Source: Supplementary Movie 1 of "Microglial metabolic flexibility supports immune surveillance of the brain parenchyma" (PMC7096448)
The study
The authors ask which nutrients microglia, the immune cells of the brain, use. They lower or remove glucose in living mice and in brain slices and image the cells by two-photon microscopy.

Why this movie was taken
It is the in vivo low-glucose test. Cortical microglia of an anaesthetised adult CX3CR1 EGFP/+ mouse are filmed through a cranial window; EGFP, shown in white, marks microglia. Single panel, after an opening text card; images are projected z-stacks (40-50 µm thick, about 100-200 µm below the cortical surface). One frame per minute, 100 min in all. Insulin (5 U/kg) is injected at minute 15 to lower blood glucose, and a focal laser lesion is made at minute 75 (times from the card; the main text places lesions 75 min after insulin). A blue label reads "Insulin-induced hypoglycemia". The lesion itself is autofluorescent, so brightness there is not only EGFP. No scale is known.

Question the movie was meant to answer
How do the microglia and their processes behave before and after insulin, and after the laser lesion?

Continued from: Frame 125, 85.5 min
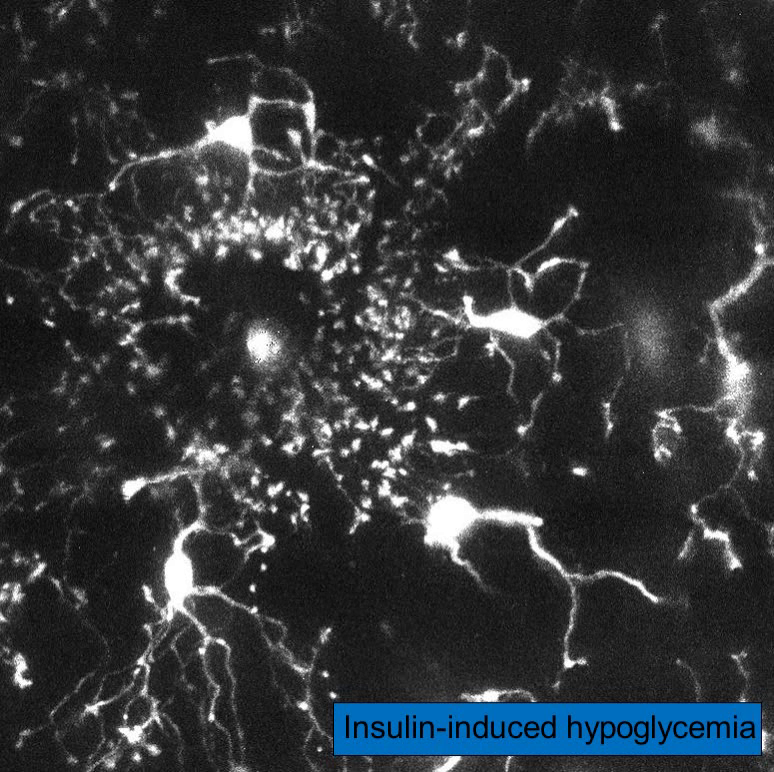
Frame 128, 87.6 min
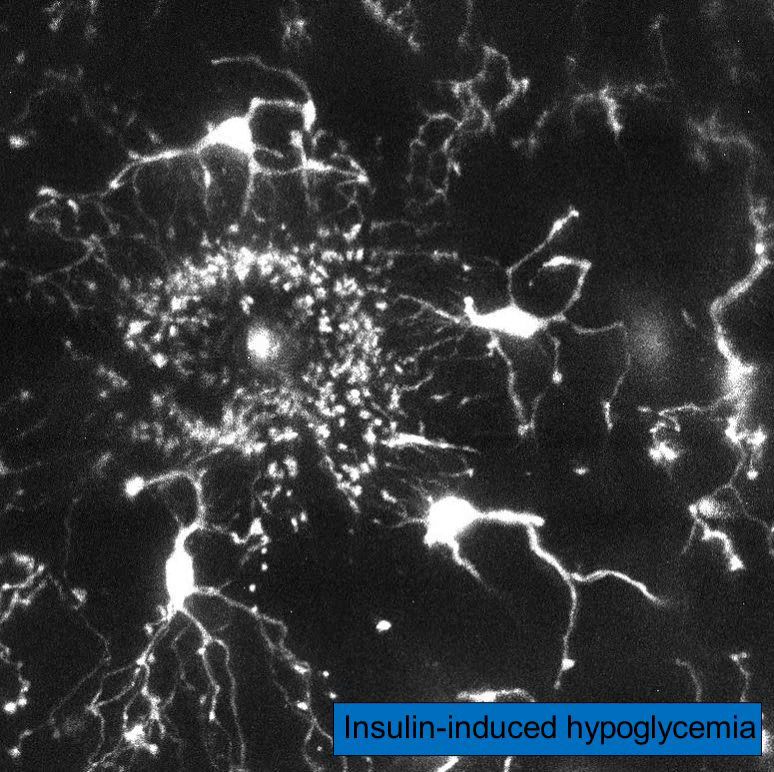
The microglia are closing their separate fronts into one ring around the injury, step by step and without slowing. The upper-left cell's band of bulbous tips moves down, and a few pioneers nearly touch the lesion. The upper central and lower central cells' tips merge into a dense flank, and a hazy cluster leaves the lower-left cell's upper process to close the underside.

Behind the tips, fine radial shafts now run back toward the upper-left, upper central and lower central somata. This supports my suggestion that the tips are tethered extensions, not fragments. Territory just outside the ring is thinning, so cells are probably drawing membrane and cytoplasm from side branches, while the lower central trunk and lower-left descending arbor persist.

Tips from neighbours crowd together here, so the attractant probably overrides the spacing I suggested during surveillance. Somata stay put, and sustained growth under presumed hypoglycemia still implies usable fuel. A narrowed gap remains above and beside the lesion.

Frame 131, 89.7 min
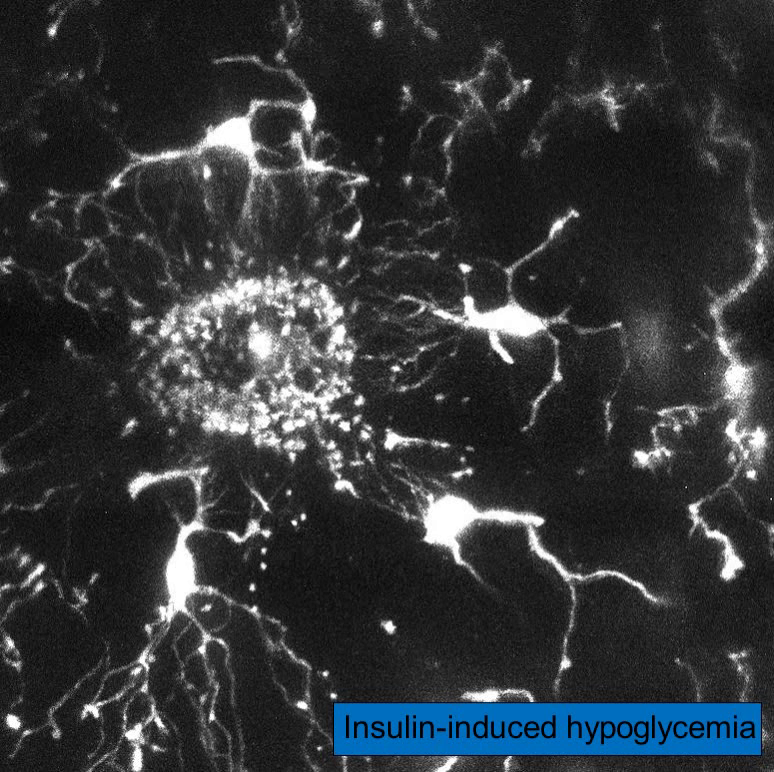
The microglia are tightening their ring into a compact collar around the lesion, advancing in each one-minute step. The upper-left cell's band drops toward the damage and the upper central cell's flank moves in, while the far side of the ring closes less. Behind the front, long fine shafts now cross the vacated space to the upper-left, upper central and lower central somata, strengthening the case that the tips are tethered.

The upper central cell also shrinks its looping process on the side away from the injury and cuts a descending branch to a stub. This supports my guess that cells reuse membrane and cytoplasm from other branches, though the lower central trunk remains.

Between lesion and ring, tips fill one side with a mesh around dark rounded spaces, perhaps unlabelled cell bodies, leaving a dark pocket opposite. The underside has pulled away from the lower-left cell's thickened upper process, so my assignment of that cluster to it is less certain.

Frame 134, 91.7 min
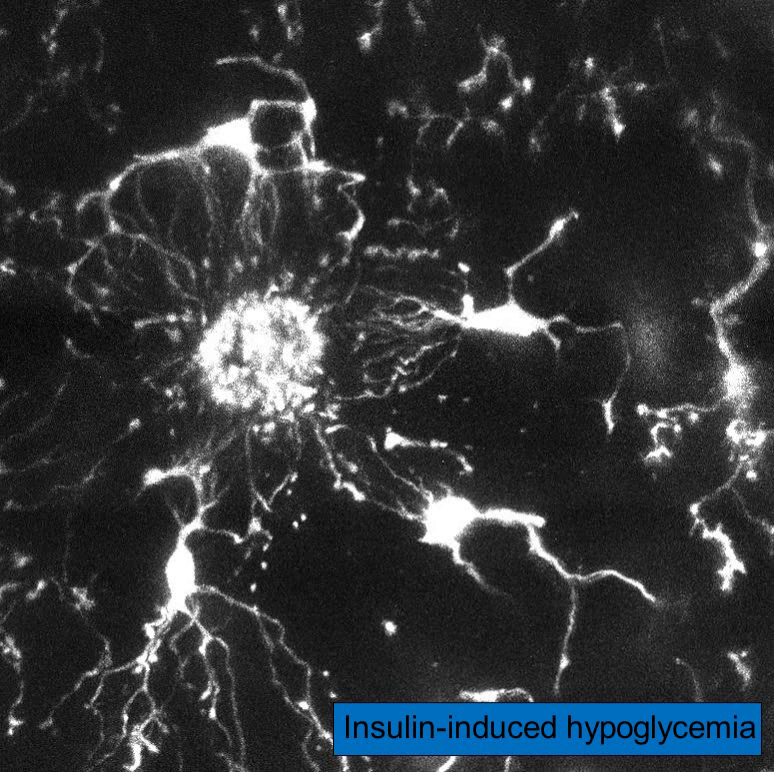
The microglia have collapsed their collar into a dense cap over the lesion, largely completing containment about a dozen recorded minutes after the injury appeared. The collar shrinks at every step to little over half its width, and the lagging side, away from the upper central cell, now moves furthest, centring the mass on the damage. Tips fill the dark pocket until the autofluorescent core no longer stands apart. The dark rounded spaces fill too, so they were probably gaps between processes rather than the cell bodies I suggested.

Fine shafts now fan from the lower-left cell's upper process to the cap, restoring my assignment of the underside cluster to it. The upper central cell loses a stubby branch beneath its soma and shortens a descending one, consistent with reallocating membrane, while the lower central trunk persists. Somata stay put. Convergence without stalling means enough ATP remains under presumed hypoglycemia, though the movie cannot identify the fuel.

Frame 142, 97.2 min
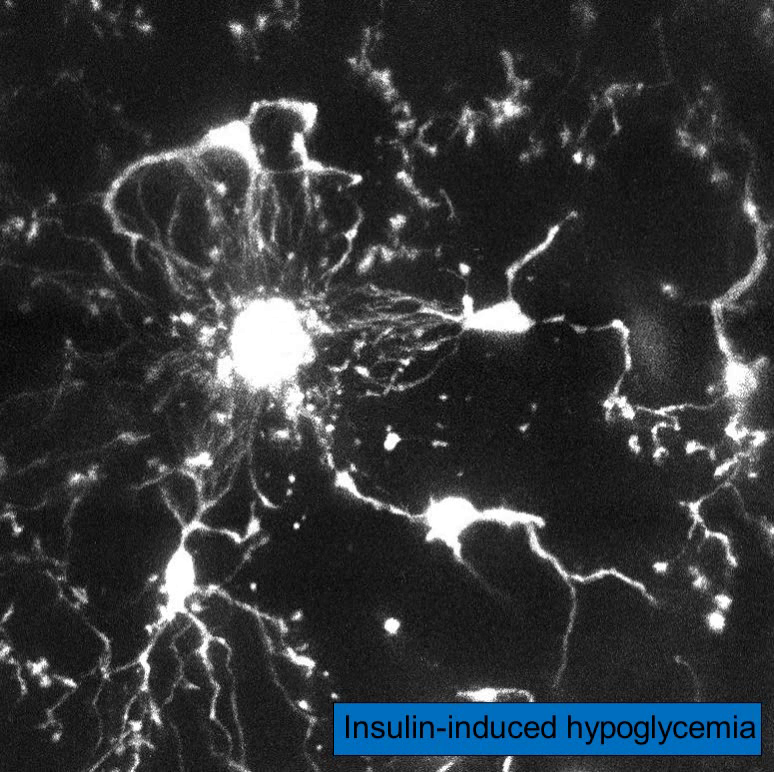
The microglia finish compacting the cap, then hold it. Within about two recorded minutes, packed tips close the remaining gaps and the speckled mass shrinks by roughly a third into a solid core. Its width then barely changes, probably because the tips have met the damage and one another. My last note therefore called containment slightly early. EGFP and autofluorescence saturate the core, hiding any further turnover inside.

Recruitment continues outside it: bulbous tips line the shafts from the upper-left and upper central cells, and branches from above extend inward as a beaded chain. The lower central cell's fine shafts give way to one thicker process with a swelling along it. The upper-left cell's long process on the side away from the injury almost vanishes in a single step; a slight field-wide shift in that step means it may have left the slab, not withdrawn.

The upper central cell thickens its far-side descending branch and swells its end into a bulb, which comes to meet a tuft growing from the right-hand cell. Membrane is thus not simply drained toward injury. Somata stay put, and growth away from the lesion too suggests ATP is still available under presumed hypoglycemia.

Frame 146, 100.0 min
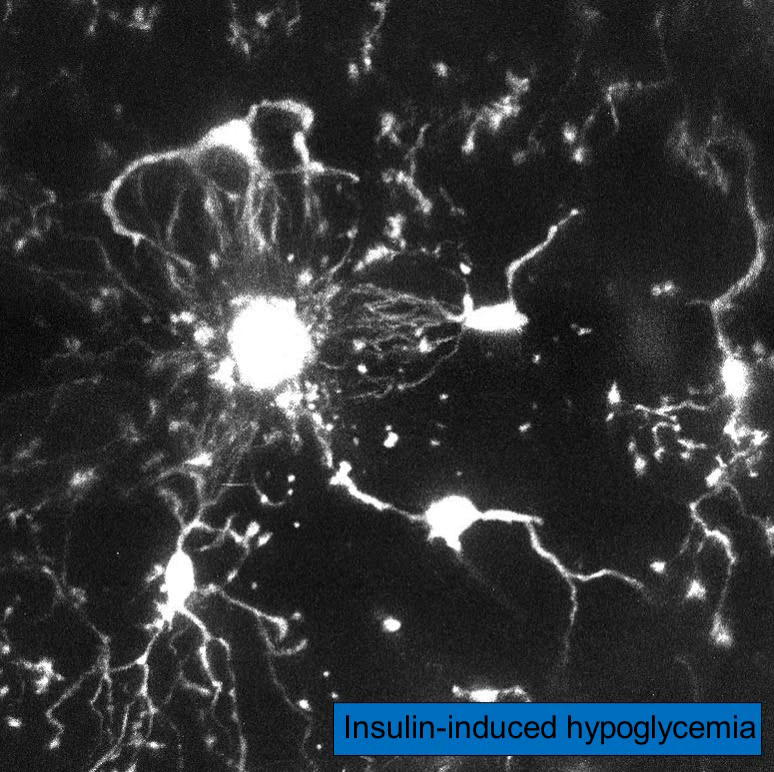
The microglia hold the completed cap while reshaping branches outside it. The core keeps its width, and shafts from the upper-left, upper central and lower-left cells stay anchored to it, so containment looks stable about 24 recorded minutes after the injury appeared.

The sharpest change is in the upper central cell, whose process facing away from the lesion collapses within two one-minute steps: the descending end goes first, leaving a bulb, then the shaft, leaving a small remnant. Its soma and neighbouring branch stay sharp, favouring rapid retraction over refocusing. The collapse comes just after this process's swollen end met the right-hand cell's tuft, and the tuft stays attached to that neighbour, so contact repulsion is a good candidate, though membrane recycling is possible too.

The right-hand cell keeps its descending branch extended, and the lower central cell's lesion-facing process thickens, so this loss is local rather than shared energy failure. Surveillance and containment both persisted under presumed hypoglycemia, suggesting flexible fuel use or sufficient residual glucose; the movie cannot separate these, or exclude subtle slowing without a normal-glucose lesion.

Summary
Microglia tile the cortex and survey it by extending and withdrawing fine branches around fixed somata. The frame-number labels include the card and run slow. At one frame per minute, the first cells (31.7) fall at minute 0, insulin (42.1) at 15, the lesion (83.4) at 75 and the last image at 99.

The cells remodelled before insulin and kept extending and retracting branches for the 60 recorded minutes after it. Field-wide jumps at 42.1, 46.2, 53.1 and 76.6–77.9 are mostly refocusing: processes that seemed lost, such as the lower central trunk, come back. Pauses look short, so they may not explain the main text's 75 minutes.

After the lesion, neighbouring microglia polarised toward it (83.4), probably following ATP/ADP through P2Y12. They sent out bulb-tipped processes that formed a ring (87.6, minute 81), collapsed into a cap by 91.7 (minute 87) and compacted into a core of stable width from about 93.8 (minute 90). The upper-left cell's front closed in at a nearly constant rate, as damage-directed processes do in awake and anaesthetised mice (PMC6513965). Fine shafts linked the core to somata that stayed in place. This growth requires ATP, so usable fuel remained.

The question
The movie answers most of this. Microglia are ramified and motile before insulin (31.7–41.4), remain so after it (45.5–82.8), converge on the lesion without stalling, and hold a stable cap at 100.0. Within uninterrupted stretches, images nine minutes apart correlate at 0.75 before insulin and 0.75–0.78 after it, so no large slowing is detectable. The same measure rises from about 0.8 to 0.93 in the companion slice movie where EGCG stops motility, so it can detect a strong block.

It cannot exclude small changes or show that the lesion response ran at normal speed: this field has no normal-glucose lesion, blood glucose is not shown, depth shifts, and the cells are few. Companion slices do form rings with glucose and caps without it, but tissue and lesions differ. Nor does this movie identify the fuel: residual glucose, glutamine, fatty acids or lactate remain possible. In glucose-free slices with EGCG, used to block glutaminolysis, processes do not converge, which points to glutamine there.

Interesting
1. Neighbours respond unequally. By 100.0 the upper central cell has lost most far-side branches, the last just after meeting the right-hand cell's tuft, while the lower central cell keeps its trunk. Membrane reallocation or contact repulsion could explain this. The asymmetry is clear, its cause uncertain. Photoconverting membrane in far branches would show whether it reaches the lesion.

2. Branches change type. Tufted surveying arbors (61.4) give way to fans of fine, nearly unbranched shafts (87.6, 100.0), whereas the lower central cell ends with one thick process. The shafts may be filopodia-like and later bundled or stabilised. I am confident of the shape change, but not its mechanism; actin and microtubule reporters with P2Y12 block could test it.

3. Containment may cost surveillance. Tissue between the two central cells and the lesion is sparsely covered at 100.0, with isolated bright spots that could be shed fragments or out-of-plane branches. I am moderately sure of the thinning, unsure of the spots. Longer imaging, deeper stacks and a second lesion there would test it.

